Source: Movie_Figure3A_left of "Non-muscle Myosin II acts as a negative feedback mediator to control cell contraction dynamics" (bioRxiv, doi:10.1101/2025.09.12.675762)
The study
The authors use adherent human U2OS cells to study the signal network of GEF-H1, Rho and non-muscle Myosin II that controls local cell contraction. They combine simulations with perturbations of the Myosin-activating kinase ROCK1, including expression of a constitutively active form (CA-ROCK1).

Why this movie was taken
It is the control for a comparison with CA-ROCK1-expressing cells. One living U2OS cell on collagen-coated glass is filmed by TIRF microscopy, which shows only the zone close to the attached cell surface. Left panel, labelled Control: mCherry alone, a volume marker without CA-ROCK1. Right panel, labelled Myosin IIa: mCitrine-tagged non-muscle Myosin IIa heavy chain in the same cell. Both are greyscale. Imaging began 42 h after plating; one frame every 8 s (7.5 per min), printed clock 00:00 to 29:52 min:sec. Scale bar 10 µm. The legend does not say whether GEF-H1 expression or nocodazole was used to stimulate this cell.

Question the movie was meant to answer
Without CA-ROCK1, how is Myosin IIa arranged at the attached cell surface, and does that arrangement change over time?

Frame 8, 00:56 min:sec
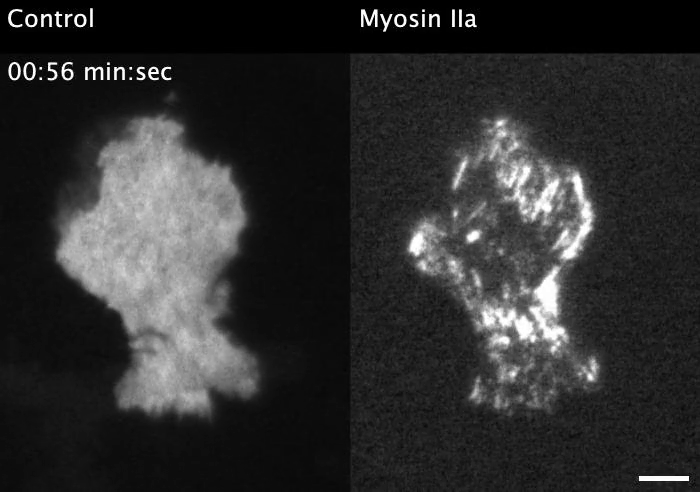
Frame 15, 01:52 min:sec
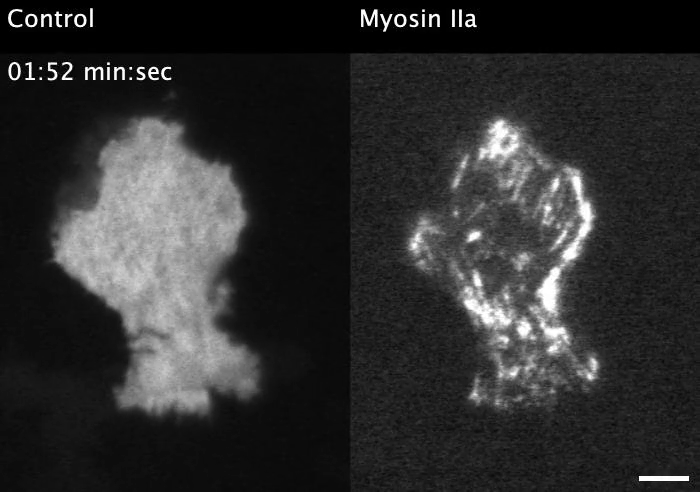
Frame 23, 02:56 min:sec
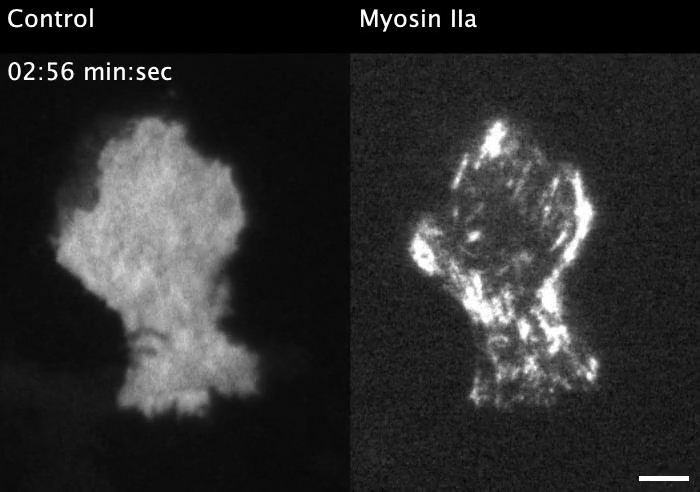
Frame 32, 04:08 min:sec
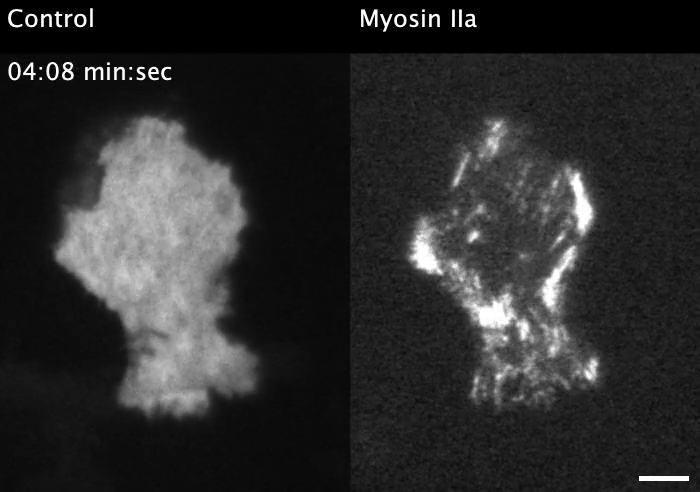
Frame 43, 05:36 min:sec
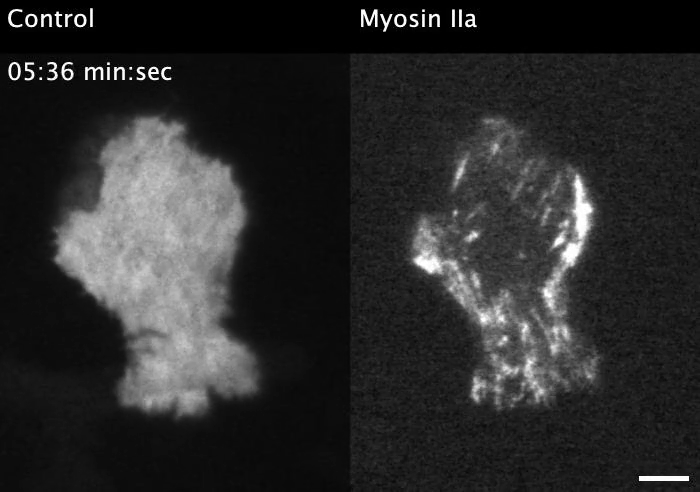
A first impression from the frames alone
A single Myosin IIa focus stays fixed for about ten minutes while the corner beside it loads and empties repeatedly. Seen: one compact interior focus stays at essentially the same place from frame 7 through at least frame 77, though dimmer toward the end. The corner cluster next to it disperses, rebuilds, disperses and rebuilds. The notes assign long life only to edge cables. Inference: a small interior site can hold myosin independently of the pulses around it and is not swept inward when the corner contracts. It may be anchored to an adhesion or a dorsal fibre end. A bright aggregate of tagged myosin is the dull alternative. Its gradual fading and the lack of drift do not separate these.

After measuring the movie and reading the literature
A fixed myosin patch that dims and refills
In one cell a small interior patch of myosin kept its place for at least ten minutes while dimming and refilling along with myosin a few micrometres away, which looks more like a short contractile fibre than a dead clump, although in a second cell similar fixed patches did not brighten with the pulses.

What cannot be tested comes first: this cell has no actin or adhesion marker and no photobleaching, so anchorage and exchange are inferred. The main test on a second cell went against a general pulse link.

The reader saw a real object, one focus in one cell. A small patch of Myosin IIa about 14 µm from the corner tip keeps its place in 71 of 71 frames, 7-77, within about 0.1 µm. Fainter signal returns there later, in about half the frames. The corner rises and falls several times meanwhile. Because the authors stabilised their stacks, 'fixed' means fixed relative to the cell image.

Two parts of the description change. It does not simply fade: it brightens by half in the first 40 s, falls to about 50 at frame 54, recovers to 85 at frame 64, nearly vanishes near frames 125 and 166 and partly refills. A simple inert aggregate would not do this, although early frames are clipped. Nor is it alone: it is the longest-lived of 18 interior spots, many of them short streaks on a similar slant.

Is it independent of the pulses? In this cell, probably not. Eight of eight tested sites vary with myosin 3-5 µm away, and none of three dark control spots follows the ring around the focus. The result survives other detrending windows and loss of the clipped frames, but not the late frames alone. The link to the corner itself is weak: a 24 s delay, significant over the whole movie but in neither half. So 'holds myosin while the corner empties' and 'is not swept inward' stand, while 'independently of the pulses around it' is not supported here.

In Movie_Figure1 fixed interior foci also last 23 min, but none of five brightens with surrounding myosin, and two go slightly the other way. There the reader's independence may be right. Fixed interior patterns are even stronger under CA-ROCK1, so persistence is not special to control cells.

The best reading is a short stress-fibre segment with changing myosin load. The paper names stress fibres and small patches, and Fig. 3A's still shows this focus; its kymograph misses it. Lehtimäki and colleagues had already shown in U2OS cells that some myosin pulses persist, form stable bundles and engage adhesions. What remains new is a measured example, not a mechanism. A memory of fixed refilling sites is possible in this cell but unsupported in the second. Co-imaging actin and paxillin with photobleaching would decide.

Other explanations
1. The reader's inference, a site that holds myosin independently of pulses: about 15% for this focus. For: never empties while the corner falls; zero-lag corner correlation not significant; in Movie_Figure1 0 of 5 fixed foci follow the pulses, so it may be right there. Against: 8 of 8 sites in this cell vary with nearby myosin.
2. Inert aggregate of tagged myosin: about 8%. For: brightest, compact, fixed. Against: 1.5-fold rise in 40 s, recovery from 50 to 85 between frames 54 and 64, axis shared with streaks, sub-spots. Pulsing cortex passing over a constant clump could add some variation.
3. Movement of the surface in the TIRF field: about 4%. The volume marker gives no consistent site signal, but the sign of its correlation flips with a 1-2 px panel offset (-0.39 to +0.33), so this is not cleanly tested.
4. Chance foci: about 3%. Against: occupied in every frame 7-77 with constant axis.

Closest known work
Nearest: PMC7877910 (Lehtimaki 2021, opened). Same: TIRF of NMIIA in U2OS; most pulses are transient, some are 'more persistent and productive' and yield stable actomyosin bundles engaged with paxillin-positive adhesions; one bundle ends on a cortical myosin patch. Differs: actin and adhesions imaged, mostly beneath the nucleus. Left as new: only a measured example of one patch that stays put and refills, in a Rho-network study; no new mechanism.
PMC7710677 (Kamps 2020, opened by keyword): same network; only reference-list hits for fibres or patches.
PMC5477492 (abstract only): local RhoA activation recruits myosin and raises force along stress fibres.
PMC13646499 (abstract only): ROCK1 at pulsing Rho zones.
Baird 2017 was searched for and not found.

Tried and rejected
Chance foci: rejected by tracking. Steady fade or bleaching: rejected by refilling. Zero-lag lock to the corner: not significant. Ring at 1.8-3 µm (r 0.61 all frames, 0.75 in frames 7-77): not relied on because of the focus's own halo; repeated at 3-5 µm with other sites masked. Pulse coupling as a general rule: rejected, 0 of 5 in Movie_Figure1. Persistence as a control-cell feature: rejected; pattern r at 8 min is 0.90 under CA-ROCK1 (shifted control 0.37) and 0.74 with ROCK1 recruitment (0.59, a weak contrast). Red-channel exclusion as adhesion evidence: depends on panel offset.

